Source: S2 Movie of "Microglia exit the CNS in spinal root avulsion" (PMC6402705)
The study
The authors use a laser to cut the central projection of a sensory root, between a dorsal root ganglion and the spinal cord, in living, anaesthetised zebrafish larvae at 4 days post fertilization. This models obstetrical brachial plexus injury. They film how phagocytic cells behave afterwards.

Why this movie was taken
It is part of the basic description of phagocytic cells around the injury. The fish is Tg(pu1:gfp);Tg(sox10:mrfp). Green (GFP) marks both microglia and macrophages; the authors tell them apart by where each cell was before injury, inside or outside the spinal cord. Red (mRFP) marks sox10+ glial and neuronal cells of sensory and spinal nerves, and debris from them. Single panel, spinning disk confocal, fish mounted on its side. Yellow box: injury site. White triangle: a tracked microglia. Untracked green cells at the injury are macrophages, according to the caption. Excerpt of a 24-hour recording; the clock runs from 00:00 to 08:05, read as hours:minutes. Playback 10 frames per second. No scale bar is given.

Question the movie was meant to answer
What do microglia and macrophages each do after the root injury, and how does each relate to the red debris?

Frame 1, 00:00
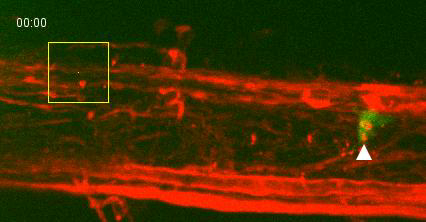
The larval spinal cord lies on its side here, its long fibre tracts and glia marked by sox10:mRFP in two bands, probably dorsal and ventral, with finer processes crossing the tissue between them. Sensory neurons in each dorsal root ganglion sit outside the cord and send central axons, supported by glia, through the root into the dorsal cord. Cutting that projection strands axon segments from their cell bodies; such segments generally degenerate and must be cleared. Two pu1:GFP phagocyte populations could do this: microglia already inside the cord, and macrophages that come from outside. Because both carry the same reporter, only their starting position separates them, so tracking from the outset matters.

At clock zero the response at the wound has not visibly begun. No GFP-positive cell occupies the injury site, where the dorsal mRFP signal is faint and interrupted with a few rounded spots; this fits damaged fibres, though the laser may also have bleached the label. The only clear phagocyte is the tracked microglia, far along the cord beneath the dorsal tract. It is bent, with one short arm along the underside of the tract and another reaching down into the cord, and mRFP spots overlap its body, so it may already hold sox10-derived material, unless those spots lie above or below it.

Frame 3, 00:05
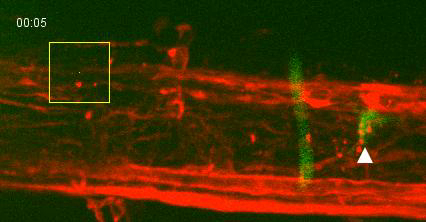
The tracked microglia holds its post, and what moves is the material associated with it. Its outline barely changes over five minutes: the same arm lies along the underside of the dorsal tract and the same arm reaches down into the cord. Within it, the large mRFP spot at mid-body gives way to several smaller ones spread toward the lower arm. Phagosomes moving or separating inside the cell would do this, though neighbouring fragments at another depth remain possible. Nothing yet shows that it has sensed the distant wound.

A second GFP-positive profile now spans the cord from top to bottom and continues beyond its dorsal edge. That reach suggests a myeloid cell outside the cord, perhaps a macrophage stretched along a segment boundary, or a cell smeared during imaging as it moved through an intersegmental vessel. One frame cannot decide, so I would not count it as microglia.

No phagocyte has reached the injury. Rounded mRFP spots persist there, consistent with uncleared debris, while the fibre signal around them dims by about a third.

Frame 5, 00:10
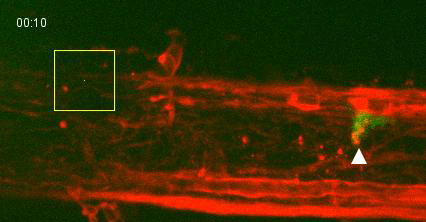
The dorsal fibres lose their mRFP signal at the wound while the tracked microglia stays where it was. Ten minutes into the recording the strands that still crossed the injury at time zero, and those just beyond it on the side away from the microglia, have faded almost to background, leaving the rounded spots. The dorsal tract nearer the microglia keeps its brightness. Cut axons and their glia breaking down would give this pattern, but bleaching by the laser could as well; the ventral tract at the same level also dims, less strongly, so a change of focus contributes.

The microglia has not begun to migrate: once the shift of the whole cord is allowed for, its body, bent form and arms are all unchanged. mRFP spots now fill its lower arm, having been higher in the body at the start. Movement of spots inside a steady outline favours material held within the cell, probably in phagosomes, though fragments above or below it remain possible.

The GFP-positive profile that spanned the cord is gone. A cell stably stretched along a segment boundary now seems less likely than one passing through, perhaps in a vessel, although a change in focus could also have hidden it. No phagocyte has arrived at the injury.

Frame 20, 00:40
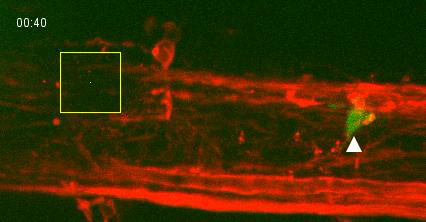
The tracked microglia is moving its cargo around while its body stays in place, and it has not begun travelling to the wound. The mRFP inclusions that filled its lower arm at 00:10 have left that arm by 00:40, while a bright inclusion, first seen in the arm pointing away from the injury, has come to sit at its tip as that arm shortened and rounded. Because the spots change position with the cell's own remodelling, this strengthens the case that they are inside it, probably in phagosomes moved along microtubules. Having been present from time zero, this material cannot be assumed to come from the cut root.

A faint GFP-positive process lies on the injury-facing side, beneath the dorsal tract; it could be early sampling in that direction, but is too weak to call polarization. The neighbouring loose mRFP fragments remain uncleared.

GFP-positive cells pass briefly at the margins: at 00:15 one lies ventral to the cord and others beyond the wound, and one is again beyond the wound at 00:30, perhaps passing macrophages. None has reached the injury. The fibre signal there has not come back although the ventral tract nearby has partly brightened, which favours real loss or bleaching over focus.

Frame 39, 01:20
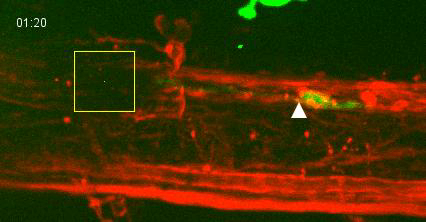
The tracked microglia sends a long process toward the injury and only then brings its body after it, using the underside of the dorsal tract as its path. From 00:45 the faint injury-facing process lengthens almost steadily, and by 01:20 its tip has passed a sox10+ cell at the dorsal edge of the cord on the near side of the wound. By then the process is about as long as the cord is deep. The faint process I would not call polarization at 00:40 was its base. The lower arm withdraws, the cell strings out along the tract by 01:00, and its bulk then moves forward, leaving a thinning tail by 01:20. This sequence suggests actin-driven extension at the front with actomyosin contraction pulling the rear. In zebrafish cord, microglia extend processes toward an ablated neuron before engulfing it, but some also patrol along the cord without any lesion [PMC4553390], so a wound signal is likely rather than shown.

mRFP inclusions appear to travel with the cell, but its body now overlies a pre-existing sox10+ structure, so not all the overlap is cargo. It leaves the loose fragments below uncleared.

Outside the cord, a bright GFP-positive cell, probably a macrophage, has appeared dorsally; none occupies the injury.

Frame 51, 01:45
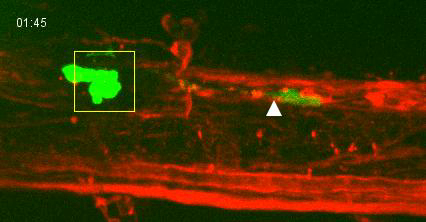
The microglia's process touches the edge of the wound first, but a macrophage from outside the cord is the first cell to enter it. The process tip comes up to the injury by 01:25-01:30, while the microglia's body is still far along the tract. The GFP-bright cell that had appeared dorsally crawls down past the sox10+ cell beside the injury by 01:35, and by 01:40 has broad front lobes and a trailing tail in the injury site, the shape of a fast amoeboid migrator. By 01:45 its body stays there while an arm probes beyond, suggesting a switch from travel to local search. Its mRFP overlap at 01:35 disappears once it moves off, leaving the structure intact, so that was superposition, not uptake. This projection cannot show whether it entered the cord, and its intense GFP could hide cargo.

The microglia's body advances far more slowly, in steps: it withdraws its tail and rounds up by 01:30, thickens the base of its leading process, then shifts its bulk forward. Its mRFP inclusions appear to travel with it, and by 01:45 small mRFP spots line the thin part of the process ahead, either cargo inside it or debris it touches.

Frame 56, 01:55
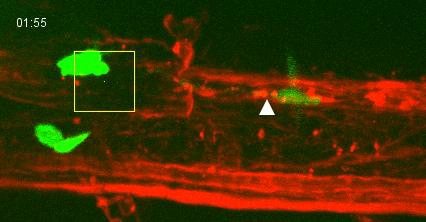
The first macrophage is searching the wound and has not cleared it. By 01:50 it has withdrawn the lobes that filled the injury and gathered its body at the dorsal edge, where it stays through 01:55, shifting only its margins. The mRFP spot it overlapped at 01:45 reappears intact beneath it, so apparent contact did not lead to uptake of that fragment; the cell may have lain at another depth.

A second GFP-bright cell appears between 01:50 and 01:55 ventral to the injury, with a rounded lobe and a tapered arm. Its sudden arrival suggests another fast recruited macrophage, though its origin was not seen and it could be two touching cells.

The microglia pauses: its body stays in place and shortens slightly, while the faint GFP line ahead weakens, perhaps as the process retracts or leaves focus. A faint GFP streak crossing it and extending beyond the cord is absent at 01:50, so it is probably a passing cell, like the 00:05 profile, rather than a microglial branch.

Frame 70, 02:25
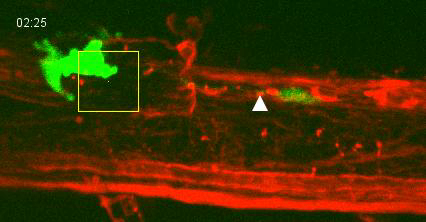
A second macrophage joins the first at the wound's dorsal edge, but neither has visibly cleared the debris. At 02:00 the ventral newcomer draws into one compact body, so a single cell now seems likelier than the touching pair I had allowed for. By 02:05 it sends a long arm dorsally, and by 02:10 its bulk has followed, the extend-and-pull pattern of fast amoeboid migration. It appears to touch the first macrophage, withdraws by 02:20, then returns, so its search is exploratory. By 02:25 its arm curves around two rounded mRFP fragments beside the wound, yet both remain outside its outline: possible probing, not uptake. The first macrophage stays put, extending and retracting lobes.

Dimmer, finely branched GFP has also appeared along the dorsal edge of the wound since about 02:00, beyond the macrophages' outlines. It could be the far end of the microglia's process branching at the wound, or another phagocyte.

The microglia's body holds its place and becomes more compact, but material moves along its route: a bright mRFP inclusion on the line of the thin process shifts toward the wound between 02:00 and 02:20, then stops just short of it. Transport inside the process would explain this, though GFP there is too weak to prove it. The streak crossing the cell was gone by 02:00, supporting a passing cell.

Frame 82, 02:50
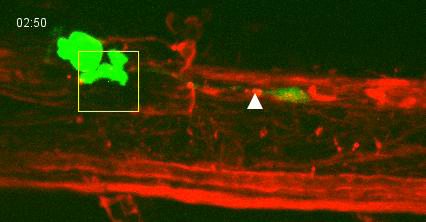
The second macrophage turns from probing beside the wound to entering the injury site, without yet carrying debris away. Its arm swings ventrally by 02:30, and by 02:35 it has separated from the first macrophage with both mRFP fragments lying between them. By 02:40 its front has thrust dorsally across the injury, and its ventral tail follows by 02:45, a rapid repolarization typical of amoeboid movement. The larger fragment now overlaps its rear edge but has not moved, so contact or early engulfment is possible; the smaller one stays outside. The first macrophage keeps its dorsal post and continues reshaping, with the dim GFP branches still beside it.

The microglia resumes a slow advance, its body edging forward and tapering toward mRFP spots. From 02:40 its thin process shows again beyond the sox10+ cell at the cord's edge, running up to the macrophage-filled wound along the same line it took at 01:25, so the earlier weakening was probably focus or thinning rather than full retraction. The mRFP inclusion that had stopped near the wound dims at 02:40, and a weak spot then lies against the macrophage's margin; it may have been carried on, taken up, or slipped out of focus.

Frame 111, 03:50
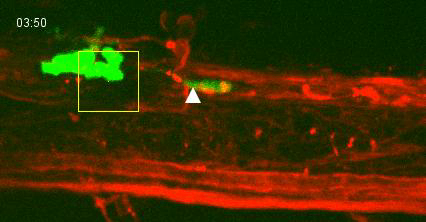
The microglia moves by pause and surge, carrying cargo at both ends to the sox10+ cell at the cord's dorsal edge. After a small advance by 03:00 it barely moves until 03:30, while its scattered mRFP signal gathers into a bright inclusion at the rear. By 03:40 the body stretches along the tract with a short tail behind the inclusion, and by 03:50 the tail is drawn in. In those twenty minutes it covers more ground than in the previous ninety. The inclusion travels the whole way with the cell, the strongest evidence yet that it is internal, probably phagosomal. A second mRFP inclusion keeps just ahead of the body from about 02:55, and moves on when the body surges, so it is probably carried in the leading process. The thin process toward the wound persists, consistent with the body following its own guide.

The macrophages remain at the wound. The second keeps its two-lobed form inside the injury, while the first sinks ventrally and elongates away from it; their outlines now merge, so contact is likely but fusion cannot be inferred. The larger mRFP fragment reappears intact by 03:40, arguing against the early engulfment I allowed at 02:50. Brief mRFP overlaps at 03:20 and 03:30 do not establish uptake. Toward the end, mRFP begins to show within the dim GFP branches at the wound's dorsal edge.

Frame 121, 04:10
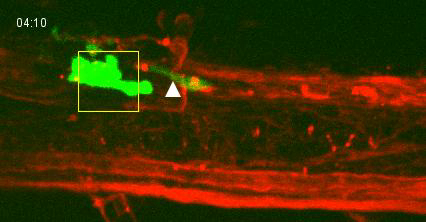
The microglia is pushing its leading process past the sox10+ cell at the cord's dorsal edge, then drawing its body after it. Its body edges forward in small steps; by 04:10 the front has become a longer, clearer process toward the wound, while the rounded inclusion has moved forward with the cell body, as phagosomal cargo would. The mRFP inclusion ahead of the body keeps its lead, running up the thin process to the edge of the wound by 04:10. It has now held the same place relative to the cell through a pause and a surge, so carriage by the microglia is more likely than chance debris in its path.

The macrophages remain at the wound but redirect their search. The lobe pointing away from the microglia withdraws by 03:55, then by 04:05 a broad lobe surges the opposite way and narrows into an arm reaching beyond the injury by 04:10. Their merged outline hides which cell owns it, and it has not visibly met the microglia. The larger mRFP fragment overlaps the macrophage margin from 04:00 but stays put, so this shows possible contact, not removal.

At the dorsal edge of the wound a compact mRFP fragment now sits within the dim, branched GFP, before the microglia's body has arrived. Either the microglia's far branches or a separate dim phagocyte is already in contact with debris there.

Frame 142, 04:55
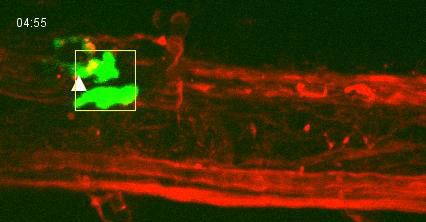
The microglia reaches the injury, carrying mRFP cargo with it. Its body surges past the sox10+ cell by 04:20 and compacts beside the wound through 04:30. By 04:40 its inclusions have moved into the injury, overlapping the resident macrophage. The inclusion that led its front goes in with it in the same step. Because the overlapping GFP merges, transfer to the macrophage cannot be excluded. The dim GFP branches dorsal to and beyond the wound were there before the body arrived, and they still hold the mRFP fragment at the dorsal edge, which looks larger by 04:45. By 04:55 more fine processes reach beyond the wound beside another mRFP spot, suggesting debris sampling; I cannot tell which branches are the microglia's own and which might belong to a second dim phagocyte.

The macrophages separate, so their merged outline was contact or overlap, not fusion. One stays dorsally in the wound; the other rushes out past the microglia by 04:20, then turns back by 04:40 and occupies the ventral injury by 04:55. The sox10+ structure it crossed remains visible, so that overlap was not clearance. The microglia continues inward despite this close passage, giving no sign that macrophages exclude it.

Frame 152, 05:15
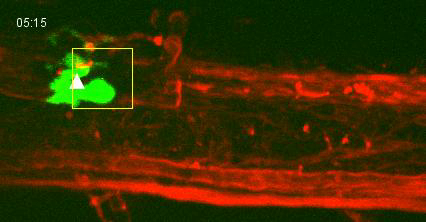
The microglia appears to keep its debris while the macrophages swarm past it. At 05:00 its mRFP cargo shows as two rounded inclusions beneath the dorsal macrophage's bright GFP. That macrophage stretches past the wound, away from the side the microglia came from, by 05:05, then withdraws its rear lobe and by 05:15 has drawn its bulk over to join the ventral cell. The mRFP stays behind, now flattened into a bar among fainter GFP processes that are probably microglial. This makes the transfer I left open at 04:55 less likely, though a small share could have been passed on.

The ventral macrophage rounds up with a tapered arm, so both are still searching actively. Their outlines merge again, probably another contact. The small mRFP spot beyond the wound is overlapped by GFP processes around 05:05 but reappears at a cell margin, so it was touched or overlain rather than cleared. The fragment on the dorsal edge also persists, with faint GFP beside it.

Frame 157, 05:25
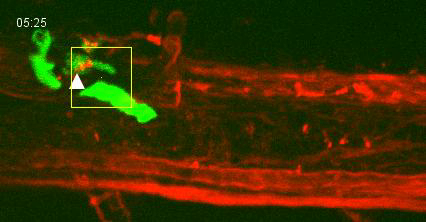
The macrophages leave the wound centre in opposite directions, and the microglia stays with the debris. By 05:20 their merged outline has split again, confirming separate cells. One stretches dorsally beyond the wound; the other thins its rear into a tail, then by 05:25 draws it in and pushes its front ventrally out of the injury, toward the side the microglia came from. Neither carries off an obvious mRFP inclusion. The first macrophage ends in a GFP ring with no mRFP inside, perhaps a large vacuole or a looped process, and the small mRFP spot beside it remains uncleared.

Their departure exposes the dimmer microglia, whose mRFP bar tilts and shifts within its GFP while a short process strengthens beside it. This further supports retained cargo over transfer. The dorsal-edge fragment, compact until now, turns ragged and mixes with GFP by 05:25, possibly because a microglial process is breaking it up or engulfing it, though overlap in depth could look similar.

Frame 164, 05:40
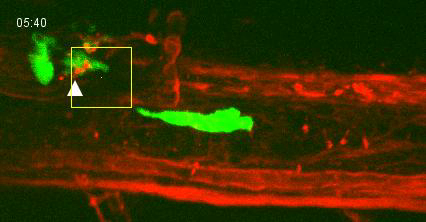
The ventral macrophage leaves the injury quickly, while the microglia remains with its debris. The macrophage pushes out a narrow front by 05:30, then shifts its whole body past the sox10+ structure by 05:35. By 05:40 its rear thins into a tail and its front becomes lobed, with little further advance. This burst suggests protrusion at the front followed by actomyosin-driven retraction of the rear. It carries no obvious mRFP cargo, although its intense GFP could mask small inclusions. Its path overlaps the cord in projection, so it could lie inside or over it.

The other macrophage extends a short lobe toward the microglia at 05:30, withdraws it by 05:35, then rounds up. Its GFP ring opens and is lost by 05:40, favouring a looped process over a stable vacuole.

The microglia's mRFP bar splits into clumps that shift within its GFP, consistent with moving phagosomal cargo. The dorsal-edge fragment looks compact again by 05:40, still overlapped by GFP, which weakens my suggestion that it was being broken up; wrapping or engulfment remains possible.

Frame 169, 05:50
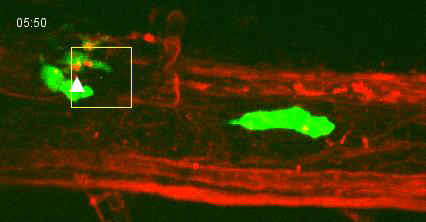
The macrophages keep patrolling in bursts while the microglia stays with its debris. The departing macrophage continues along the cord between the two tracts, away from the wound. Its front advances at a similar pace in both five-minute steps, while the tail thins and is then drawn in, so the slowing I noted at 05:40 was only a brief pause. By 05:50 it lies across a loose mRFP fragment ahead of its old front. That fragment shows through the GFP at its original place, so this is overlap or contact, not yet uptake.

The other macrophage bends into a hook by 05:45, then turns back and pushes a lobe into the ventral injury, beneath the microglia. Its body now covers the small mRFP spot beside it, which may be engulfed or merely overlain.

The microglia's mRFP clumps round into two compact spots within its GFP, consistent with phagosomal cargo being rearranged, and it keeps its short process. The dorsal-edge fragment remains, still overlapped by faint GFP.

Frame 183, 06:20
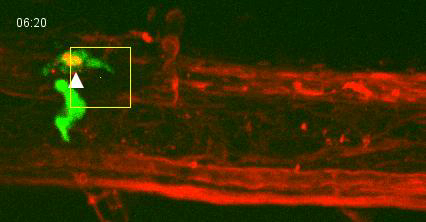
The microglia probably takes in the dorsal-edge fragment while both macrophages leave without obvious debris. The fragment, still overlapped by GFP at 06:05, appears as an mRFP strand reaching toward the microglia's body at 06:10. By 06:20 it is gone from the dorsal edge, the fine GFP processes there have shortened, and the cell's two inclusions have become one larger mRFP mass. This fits a process drawing material into the body, perhaps with phagosomes fusing or clustering. Local focus could contribute, but nearby dorsal mRFP stays visible.

The departing macrophage runs along the cord and out of view by 06:15. The fragment it covered reappears unmoved by 06:00, so that was not uptake. Nearby rod-like pieces become smaller spots as it passes, perhaps broken up or reoriented by contact, but they remain.

The other macrophage sends an arm ventrally from 06:05 and shifts its bulk out of the wound, leaving the small mRFP spot uncovered. Engulfment of that spot, which I allowed at 05:50, now looks unlikely.

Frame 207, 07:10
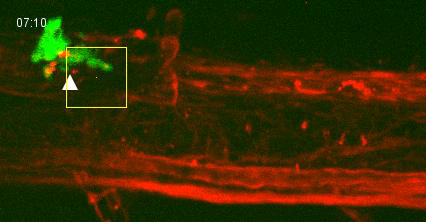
The microglia spreads its cargo through its processes while staying at the wound. From 06:25 its single mRFP mass strings out into a GFP-positive arm on the side away from its route in, and by 06:35 a second cluster fills the end of that arm. Breaking up this readily favours clustered phagosomes over the fusion I allowed at 06:20, although a second, dim phagocyte could own the far cluster. The opposite process, crossing the injury, shrinks by 06:35, regrows from 06:50 as a thin, beaded extension with a small mRFP spot, and thickens by 07:10, suggesting renewed sampling rather than departure.

The macrophage lingers ventral to the wound until 06:50, then turns and surges dorsally. At 07:00 it covers the far mRFP cluster; by 07:10 its bulk has moved on beyond the dorsal tract, leaving the cluster behind. This close pass therefore did not visibly remove the debris, though uptake of a small piece could be masked.

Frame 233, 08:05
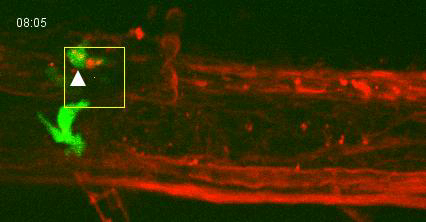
The microglia gathers its spread-out cargo and rounds up at the wound, while the macrophage sweeps through and leaves the debris behind. At 07:25 an mRFP-filled strand joins the far cluster to the microglia's body, weakening the second-phagocyte reading I allowed at 07:10. The far cluster shrinks from 07:40, and the process crossing the injury, still extended at 07:50, is drawn in by 07:55. By 08:00 the mRFP mass has swung to the injury-facing side of the body, where it stays at 08:05, and the far site keeps only dim GFP and a small spot. This fits process retraction with phagosomes carried through the cell, although a focal change or a separate dim cell could explain the loss at the far site. The remaining spot lies close to where the small loose fragment sat before the arm covered it, so that fragment was probably overlain rather than taken up.

The macrophage turns back between 07:15 and 07:25, crosses the injury, and is ventral to it by 07:35. There it holds its body in place and extends a thin arm, probably sampling. It carries no obvious mRFP, though bright GFP could mask small pieces. A small mRFP spot beneath the microglia persists, so clearance remains incomplete.

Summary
Cutting the root leaves sox10+ debris that two pu1+ phagocyte populations reach by different routes. Dorsal fibre mRFP at the wound fades within ten minutes and does not return. The tracked microglia, already overlapping mRFP spots, starts far along the cord and holds its post until about 00:45. It then grows a process about as long as the cord is deep along the underside of the dorsal tract, touching the wound's edge by 01:25–01:30. Its body follows in pauses and surges, carrying mRFP inclusions, probably in phagosomes, and enters the injury by 04:40.

Macrophages are the first cell bodies there: one fills the site by 01:40 and a second joins by 02:25. They probe, overlap, separate and patrol. Between 05:20 and 06:20 both move out of the wound, one running along the cord, and the other later sweeps back through. The microglia stays, probably takes in a dorsal-edge fragment around 06:10–06:20, spreads cargo through its processes, and gathers it by 08:00–08:05. Some debris remains.

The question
Partly answered. Macrophages arrive early, move fast and do not settle, and I saw none carry away obvious debris: fragments they covered reappeared in place (01:50, 03:40, 06:00), and the departing cell at 05:40 shows no mRFP inclusion, although a loose fragment shows through its GFP at 05:50. The microglia's process arrives early, its body later; it stays and keeps mRFP associated with it (03:50, 04:40, 05:40, 08:05), with one probable local uptake at 06:10–06:20. The movie therefore links debris mainly to the microglia.

It does not prove exclusive clearance. Macrophage GFP could still mask small cargo, depth is unresolved, and some microglial mRFP was present from 00:00. Dim, branched GFP sat at the dorsal wound edge from about 02:00 and held mRFP by 03:55, before the microglia's body arrived; it may be the microglia's far branches or another phagocyte.

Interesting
1. The microglia reaches the wound with a process about three hours before its body enters, and brings inclusions present from the start while leaving loose fragments nearby. Earlier meals may not prevent recruitment, and wound cues may outrank local debris. The process growth is clear; the priority is a guess, since zebrafish spinal microglia can patrol along the cord without a lesion [PMC4553390]. Filming before injury, sham controls, photoconverted root axons and a phagosome or acidity reporter would test it.

2. The microglia is dimmer and its body slower than the bright macrophages here. Brightness cannot be used to name cells: in another recording from the same study (S8) the tracked microglia is brighter than the tracked macrophage, perhaps because of depth. Lineage-specific reporters and quantified tracks with a scale would separate identity, depth and migration mode.

3. Both cell types may cross the cord boundary: a macrophage overlaps the cord at 05:40, and the microglia ends at the dorsal wound. The injured root might open a passage. I have low confidence from projections. Volumetric imaging with a basement-membrane or glia limitans marker, in injured and sham fish, would show any crossing.

